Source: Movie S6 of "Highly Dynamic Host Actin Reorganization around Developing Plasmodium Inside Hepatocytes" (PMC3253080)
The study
The authors infect cultured human hepatoma cells (Huh7) with sporozoites of the rodent malaria parasite Plasmodium berghei and film living cells between 3 and 34 hours post infection (p.i.). Inside the host cell the parasite develops within a parasitophorous vacuole. They ask how the host cytoskeleton behaves around it.

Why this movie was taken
It is one of the time-lapse recordings used to follow host actin and the parasite together in the same living cell. The Huh7 cells stably express mCherry::β-actin (red, host actin); the parasite expresses GFP (GFP-Pb). Left panel: merge of host actin (red) and parasite (green). Right panel: the parasite GFP channel alone, in grey. Widefield fluorescence, 63× objective, 37°C and 5% CO2, one image every 20 s; the printed clock gives hours p.i. and runs from 12.37 to 14.70 h. No drug or knockdown is mentioned for this movie. Scale bar 10 µm.

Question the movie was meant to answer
How do host actin and the parasite each behave over this period, and is there any relation between the two?

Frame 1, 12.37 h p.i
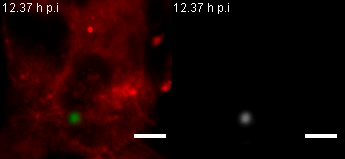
The parasite has already given up the slender, motile form in which a sporozoite enters a hepatocyte: its GFP fills a compact, rounded body about 3 µm across, as expected of an early liver-stage trophozoite before the nuclear divisions of schizogony. From other work, it sits inside a parasitophorous vacuole whose membrane, derived from the host cell and remodelled by parasite proteins, separates it from the cytoplasm while nutrients pass across. GFP marks only the parasite, so the vacuole membrane itself is not seen.

The Huh7 host keeps its actin turning over between monomers and filaments, which build the cortex, stress fibres and short-lived assemblies on membranes. mCherry::β-actin reports both pools: a diffuse cytoplasmic haze, fine fibres near the cell base, scattered puncta and a dense patch beside a dim oval area, most likely the nucleus. The parasite lies next to that area, well away from the dense patch. No actin shell stands out around it now, although widefield blur could hide a thin one. The host can make one: in the companion Movie S2, which appears to show this same cell and parasite, a shell came and went within about four minutes near 11.7 h, leaving the parasite GFP-positive.

The recording asks whether host filaments gather around the vacuole, and whether any such gathering accompanies parasite movement, change of shape or loss of GFP, which would hint at host attack, or instead uninterrupted growth.

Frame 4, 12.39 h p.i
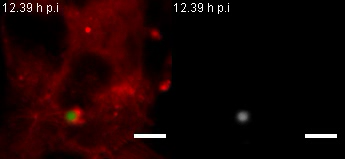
The host cell has begun to build actin against one side of the parasite, probably on the cytoplasmic face of the vacuole membrane. Within about a minute, mCherry::β-actin goes from no visible enrichment there to a faint crescent, then, 20 s later, a bright, lumpy cap on the side facing the dense actin patch. A slight refocus coincides with its first appearance, but the cap keeps brightening afterwards while the surrounding actin stays steady, so focus alone is an unlikely explanation.

This speed suits local filament nucleation from the monomer pool, perhaps by Arp2/3 or formins, better than slow cortical rearrangement; capture of pre-existing filaments or actin-coated vesicles remains possible, since β-actin reports no nucleator.

The parasite remains round, with GFP retained, so its cytoplasm shows no sign of leaking. Most of its small displacement is shared with nearby host puncta, giving no clear evidence that the actin is pushing it. Whether the cap spreads, persists or disassembles is still open.

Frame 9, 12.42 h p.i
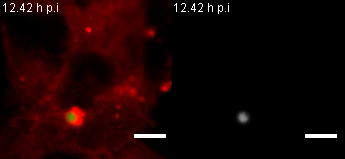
The host keeps adding actin to the cap on the parasite, so this is a sustained assembly rather than a brief flash. Over roughly 100 s, mCherry::β-actin fills the gaps between the first lumps and merges them into a continuous, two-lobed mass about 3 µm deep. Most of the gain comes in the first minute; after that the signal looks near saturation, so a slower rise could be hidden.

Such depth goes beyond a single layer on the vacuole membrane and suggests a dense, probably branched network growing outward from it, although widefield blur exaggerates the thickness. The cap's edges now reach around the parasite's flanks, with a weak rim beginning on the opposite side, yet the strong asymmetry suggests that nucleators are concentrated, or activated, on one face.

The parasite barely moves, so this much actin is not propelling it. Its GFP persists in a compact body; the slight unevenness in its outline is too small to show compression. The smaller coloured area in the merge partly reflects overlapping actin signal.

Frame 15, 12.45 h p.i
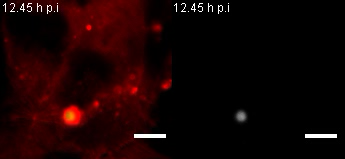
The host's actin now wraps the whole parasite, having spread from a one-sided cap into a nearly even shell within two minutes. mCherry::β-actin closes around the far side and rises over the parasite body itself, probably because filaments now cover its upper or lower face. The thick lobe shrinks at the same time, so nucleation probably spreads around the vacuole while older network disassembles or redistributes.

In the last minute, the shell also sends a short actin-rich projection toward the dense patch. The projection lengthens by about 2 µm, and 20 s later only a bright punctum and a faint trail remain, clearly separated from the shell. A rate near 0.1 µm/s suits a vesicle driven by an actin comet, though a thin membrane tubule or motor-pulled fragment is equally possible without a membrane marker.

The parasite stays round and retains its GFP. Its roughly half-micrometre sideways shift is partly shared by nearby fibres, so the actin is not clearly propelling it.

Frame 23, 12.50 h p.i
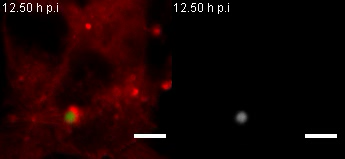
The host is now dismantling the actin shell, within minutes of completing it. mCherry::β-actin stays nearly complete for the first 40 s or so, then thins over the parasite body and the side away from the dense patch. By the end only a lumpy cap remains, on roughly the face where assembly began. Nearby puncta and fibres persist, so bleaching or defocus is unlikely to explain this local loss.

Filament removal now outpaces nucleation, probably through cofilin severing and debranching once nucleators switch off. The surviving cap suggests that nucleation lasts longest at its original site, or that the densest network simply takes longest to clear.

The escaped punctum vanishes within 20 s, through disassembly or leaving focus. Late on, another small punctum appears beside the bared face and soon fades, perhaps a shed fragment.

The parasite stays round, nearly stationary and GFP-positive. It emerges intact from this wave, with no sign of lysis, as it apparently did from the earlier shell in Movie S2. That earlier shell cleared fully, whereas this one leaves a one-sided remnant. The parasite's greater prominence in the merge reflects actin loss.

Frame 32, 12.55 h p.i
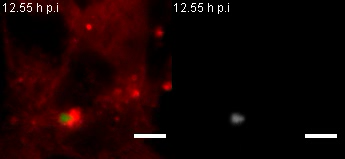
The parasite now changes shape and moves away from the host's actin cap, the first sign in this movie that the two may be mechanically coupled. For the first minute it stays round, about 3 µm across, while the host keeps trimming the cap. Then, within about 40 s, its GFP body stretches away from the cap to about 4.0 by 2.4 µm, beginning while mCherry::β-actin is at its lowest. The cap starts to brighten about 20 s after the stretch begins, and over the rest of the interval it thickens and spreads around the near end, while the parasite is two-lobed with a slight waist. By the end the embedded end is tapered and the free end broad, its centre about 1.4 µm from the start, against a slight opposite drift of the host.

One-sided polymerization, perhaps with myosin contraction, could squeeze and push the vacuole toward its bare side. Because the stretch led, if only by one image, the parasite's own shape change, or motor pulling, could instead have started it, with actin following; release from the shrinking cap is also possible. Some basal fibres fade, so a focus shift may exaggerate the outline change.

GFP stays confined, so the parasite is deformed but not visibly lysed. The earlier dismantling was therefore a pause before renewed assembly.

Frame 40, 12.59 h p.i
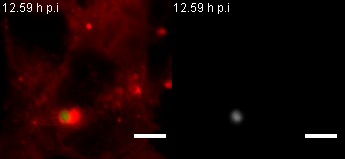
The parasite recovers a compact, rounded shape while the host keeps its actin assembled, so a large cap alone does not hold it deformed. Within about 80 s, the waist disappears and the tapered end draws out of the cap by nearly 1 µm, while the free end hardly moves. By the end, the GFP body is round to slightly oval and still confined, with no sign of lysis. Recoil of the parasite and its vacuole, or actin squeezing the tail free, could explain this; a focus change may smooth the outline further.

Meanwhile, mCherry::β-actin merges from separate lobes into one dense mass about as wide as the parasite, and a weak rim extends around the free side. Nucleation probably still favours the original face, with crosslinking or myosin compacting the network. In the last minute both partners nearly stop changing, and the parasite shows no further net movement: the earlier shift was a brief episode, not continuous actin-driven propulsion. Saturation could hide ongoing filament turnover.

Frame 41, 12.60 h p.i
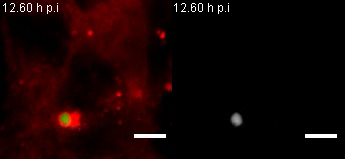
The host keeps its actin assembled on the parasite, and little in their relationship changes over this single 20 s step. The main difference is a refocus: distant host puncta sharpen or fade, and the parasite, its cap and several puncta shift together by about 1 µm, so this is not parasite migration or actin-driven propulsion.

The sharper plane shows mCherry::β-actin as a thin, nearly complete rim around the parasite, joined to a thick, angular cap on the original face. The cap's irregular outer edge suggests several clustered actin bundles or growth sites, rather than one smooth ball. The single fused mass and smooth outline described in the previous note were therefore probably exaggerated by blur.

The parasite's GFP body is now a crisp, slightly oval shape, about 3.7 by 3.0 µm, a little longer across the cap axis than along it. It might be flattened gently against the cap, but the focus change prevents a firm claim. Its GFP is also about 40% stronger in one step. That is too fast for growth or new protein; sharper focus accounts for some of it, and GFP may also have recovered from bleaching if the light was briefly off. Its sharp boundary argues against lysis.

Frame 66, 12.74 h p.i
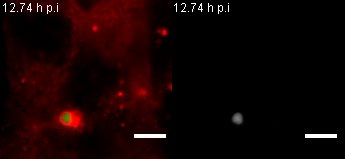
The host now holds its actin assembly on the parasite for a full eight minutes, in contrast to the earlier shell, which was dismantled within minutes. mCherry::β-actin keeps a thick cap on the original face and a thin rim around the rest, while the cap's outer edge changes from angular to ragged, with short extensions pointing away from the parasite. A steady bulk with a shifting edge suggests that polymerization and disassembly are roughly balanced, probably with nucleators still active on that face; a stable, crosslinked network would look similar, since total β-actin does not report turnover.

The parasite stays compact and makes no net movement relative to nearby host puncta, so a lasting one-sided cap is not enough to propel it. Its GFP falls by about a third, nearly all in the first 100 s, and then levels off at about the value it had before the sudden brightening. The outline stays just as sharp and as wide during the fall, so defocus is unlikely; the fast decay probably means that GFP which had recovered during a pause in illumination was bleached again. GFP has not visibly spilled into the host, so this is not leakage.

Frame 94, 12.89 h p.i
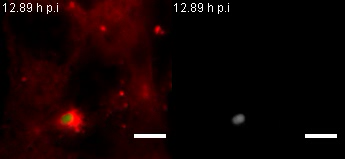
The host remodels its actin cap without dismantling it, and late in these nine minutes the parasite changes shape again. mCherry::β-actin first bulges into a rounded lobe on one flank of the cap, which holds for about five minutes and then blends into a broader, spiky mass. This points to local bursts of polymerization within a persistent network, although shifting or bundling of existing filaments could look similar.

The parasite stays nearly round, about 3 µm across, while the lobe builds. Then, over about three minutes, its GFP body lengthens to about 3.7 µm and narrows to about 2.6 µm, tilted toward the flank where the lobe grew. Actin reorganization leads this time, unlike the earlier stretch, so squeezing or pulling through the vacuole membrane is plausible; turning of an already oval parasite could also contribute. It shows no waist and no clear displacement beyond host drift, and GFP remains confined.

The distant dense actin patch condenses into a streak and then fades, suggesting separate remodelling or a focus change.

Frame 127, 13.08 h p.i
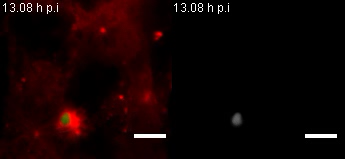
The parasite changes orientation or shape while the host keeps its actin cap on the same face. The long axis of its GFP body starts roughly along the cap axis, passes through rounder, slightly angular outlines over about six minutes, and ends lying across that axis. It then stays there for about four minutes, roughly 4 by 3 µm. An oval parasite and vacuole could be turning, or the body could relax and be re-flattened against the cap. The rounder intermediates favour some reshaping, but tilt out of plane would look similar.

mCherry::β-actin remains a dense mass with a ragged, finely spiked outer edge, and late on it reaches further around one flank. This suggests continued local filament growth or bundling, without propulsion: the parasite shows little net movement. Its GFP dims slightly but stays confined, giving no sign of lysis.

The distant actin patch brightens again into a streak, then fades while neighbouring puncta persist, so its earlier fading was not a permanent loss, and remodelling now looks likelier than focus.

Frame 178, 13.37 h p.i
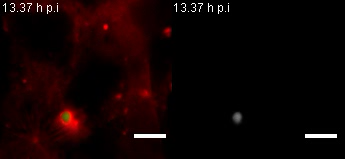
The host begins trimming its actin cap, slowly this time, and shifts actin's weight to the layer around the parasite, which meanwhile narrows and then shortens. For about seven minutes mCherry::β-actin keeps the broad, spiky mass. Over the next ten or so the outer network thins to a dim halo, while the rim brightens, most clearly on the side away from the cap, leaving a smaller lobe on the original face. Disassembly probably outpaces growth at the cap's outer edge, while filaments near the vacuole membrane are renewed or protected. Fine fibres, some converging on a nearby punctum, become visible as the cap shrinks. They could be newly bundled, but focus has probably moved toward the cell base, which would also exaggerate the cap's loss.

The parasite's GFP body is most elongated, about 3.9 by 2.5 µm, in the first seven minutes, still lying across the cap axis. It then loses about 1 µm of length as the cap shrinks, ending near 2.9 by 2.5 µm. Total GFP declines only slowly over this time, so the smaller outline is not a sudden loss of contents: the parasite may be relaxing or compacting, or its long axis may be tilting out of plane. It makes no clear movement beyond drift, and its GFP remains confined, so this long-lasting actin has not visibly lysed it.

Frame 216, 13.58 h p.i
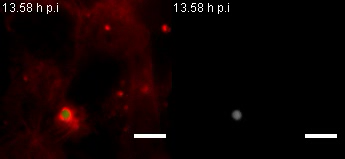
The host keeps thinning the outer actin on the original face of the parasite while maintaining the layer next to the vacuole, continuing the slow trimming seen before. Over about 12 minutes, the mCherry::β-actin lobe softens and dims with small fluctuations. The rim stays bright and looks more even around the parasite by the end. Nucleation or filament protection is probably now concentrated near the vacuole membrane, as the outer network loses filaments faster than it gains them. Gradual loss suggests this is not the abrupt switch-off that probably ended the first shell, though small focus changes blur the comparison.

The parasite goes from slightly oval to nearly round, consistent with more uniform surrounding forces, and its roughly 1 µm displacement is shared by host puncta. GFP remains confined, so the close actin rim causes no visible lysis or propulsion.

The distant actin patch condenses, changes shape and fades again while nearby puncta persist, supporting repeated local assembly and disassembly with no evident link to the parasite.

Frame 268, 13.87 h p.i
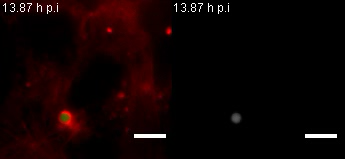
The host holds its close-fitting actin layer around the parasite for another 17 minutes, so the slow trimming has nearly levelled off and has not stripped the vacuole bare. The mCherry::β-actin rim stays bright but becomes less even again, strongest toward the original face and thinner on the far side. The outer lobe softens and spreads, then ends slightly smaller and dimmer. Nucleation or filament protection probably still favours that face, though a small tilt or focus change could also skew the rim.

The parasite stays round, about 3 µm across, with GFP confined. Its roughly 1 µm shift is largely shared by host puncta, so the persistent actin is neither propelling nor visibly lysing it.

The distant actin patch runs through another cycle: it condenses over about nine minutes, becomes an upright streak, then disperses within about five, while a nearby punctum persists. The parasite's actin does not follow this rhythm, suggesting local control of assembly at each site rather than a cell-wide swing in actin polymerization.

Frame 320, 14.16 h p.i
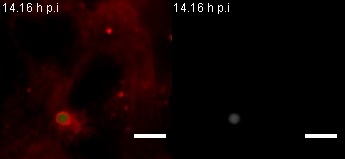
The host keeps a close actin layer on the parasite for another 17 minutes, but the layer becomes thinner and more even. The mCherry::β-actin rim loses its bright crescent and ends as a narrow, nearly uniform ring, while a soft, ragged lobe remains on the original face. This suggests that a small pool of filaments is still renewed or protected at the vacuole, with less bias toward one side. The basal fibres also blur, so a focus shift or bleaching could account for some of the dimming.

The parasite stays round, about 3 µm across, with GFP dimmer but sharply confined, so there is no sign of lysis. It ends about half a micrometre farther from the lobe's side, too little beyond the jitter of host puncta to show pushing.

The distant actin patch re-forms, stays condensed for roughly ten minutes, then fades within the last three, again without a matching change at the parasite. This supports separate local control of assembly.

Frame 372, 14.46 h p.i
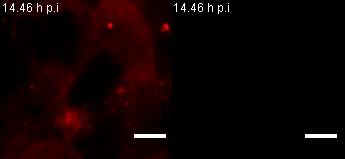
The parasite abruptly loses its GFP, most likely because it has died and its membrane has given way. For the first five minutes it stays round, about 3 µm across, and steadily GFP-positive. Then, at 14.25 h, more than 80% of the signal goes between one image and the next, and the rest within another 20 s. The mCherry::β-actin ring around it is unchanged at that moment, still sharp and open, so bleaching or defocus is unlikely. Leaked GFP would be diluted beyond detection in the much larger host cell, and none is seen there; sudden quenching in an acidified vacuole is also possible, and a GFP-channel failure cannot be excluded from that channel alone.

The actin ring then closes in. It begins to flatten within two or three minutes, and over about 12 minutes its dark centre shrinks and a fuzzy, ragged mass replaces it, brightest toward the original face. The vacuole has probably lost its contents and collapsed, perhaps aided by actin contraction, though a focus change may blur the end. GFP loss comes before collapse, so visible crushing did not trigger it; the long actin response may have contributed, or reacted to a failing parasite. The host's nuclear area and distant puncta persist, suggesting that the host itself survives. In other work, actin assembly around the parasite is listed among responses by which hepatocytes attack the parasite and survive (PMC5995216).

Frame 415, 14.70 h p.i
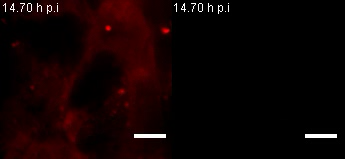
The host takes down the actin left where the parasite had been. Over about 14 minutes, the mCherry::β-actin mass first softens and breaks into lumps, then fades steadily, fastest between about 14.50 and 14.62 h, ending as a dim haze about twice as bright as the host cytoplasm. Bright puncta elsewhere and the dark nuclear area persist, and the cytoplasm does not dim, so bleaching or defocus alone is unlikely. Filament disassembly probably outpaces nucleation now that the parasite, or an intact vacuole membrane, no longer sustains it.

GFP never returns, which makes a brief focus or illumination lapse unlikely and favours parasite death, although quenching or a lasting channel failure cannot be ruled out. The host shows no rounding or breakdown.

Across the movie, host actin assembled in waves, was accompanied by a brief stretch and later by a longer spell in which the parasite was oval, and persisted for over an hour and a half before GFP loss; it then collapsed and dispersed. That order suggests a link with elimination, but one parasite cannot show whether actin helped kill it or responded to its decline.

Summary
The Huh7 host cell turns actin over between monomers and filaments, and can assemble it on the parasite, probably on the cytoplasmic face of the vacuole membrane. At 12.37 h p.i. mCherry::β-actin shows no enrichment at the round, GFP-filled parasite, about 3 µm across. By 12.39 h a one-sided cap appears, and by 12.45 h it becomes a shell. By 12.50 h the host has removed most of this shell, keeping a cap near the original site. Around 12.52 h the parasite stretches and shifts by over 1 µm, and the cap starts to rebuild within about 20 s. A thick cap and thin rim then persist, with remodelling, until about 13.2 h, and the parasite is oval from about 12.9 to 13.3 h. The outer network is slowly trimmed, leaving a close ring around a parasite that becomes round again and shows no net growth. At 14.25 h parasite GFP disappears within about 40 s while the ring is still open. The ring then collapses by about 14.46 h, and its remnants largely disperse by 14.70 h. Parasite death is the likeliest reading, while the host shows no visible damage.

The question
The movie answers this partly. It clearly shows host actin behaving dynamically at the parasite: absent at 12.37 h, a cap at 12.50 h, cap plus rim at 12.74 h, a close ring at 13.58 h, and only haze at 14.70 h. The parasite mostly stays compact, with one quick stretch, a longer oval phase and no sustained propulsion, then loses GFP at 14.25 h. The two are spatially linked, and the final sequence links them in time: long actin enclosure, GFP loss, then ring collapse and dispersal. Companion movies sharpen this. Movie S2, apparently the same cell and parasite, shows an earlier shell at about 11.72 h that cleared in some four minutes, and the parasite survived it; the parasites in Movies S4 and S5 also keep GFP beside actin clouds. A contact with actin is therefore not enough to remove GFP; what differs here is how long the actin stays. In Movie S3 a bead in a host cell gathers no comparable new shell. All this fits parasite elimination after prolonged actin enclosure, but one parasite, without a vacuole or viability marker, cannot show whether actin caused death or responded to decline.

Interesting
Actin repeatedly favours one face of the parasite in this movie: the first cap, its remnant and the rebuilt cap lie on roughly the same side, whereas the earlier shell in Movie S2 was nearly even. A lasting nucleator patch on the vacuole, formed in between, is possible (moderate confidence; surviving filaments could seed regrowth). Tagged Arp2/3 or formins, a vacuole-membrane marker and acute nucleator inhibition would test this.

GFP vanishes within about 40 s, before the actin ring closes or visibly changes. This suggests sudden membrane failure rather than gradual crushing (moderate confidence; acid quenching or channel failure remain possible). A slow fade in GFP over the preceding hour and a half looks like bleaching and is clearly different. A pH-stable parasite marker, vacuole and lysosome reporters, and actin disruption before GFP loss would separate these causes.

A distant actin patch repeatedly condenses and fades without matching changes at the parasite. It may be a separate excitable actin site (low to moderate confidence, given focus changes). Confocal stacks in infected and uninfected cells, with membrane and nucleator markers, would test whether the cycles are real and infection-related.

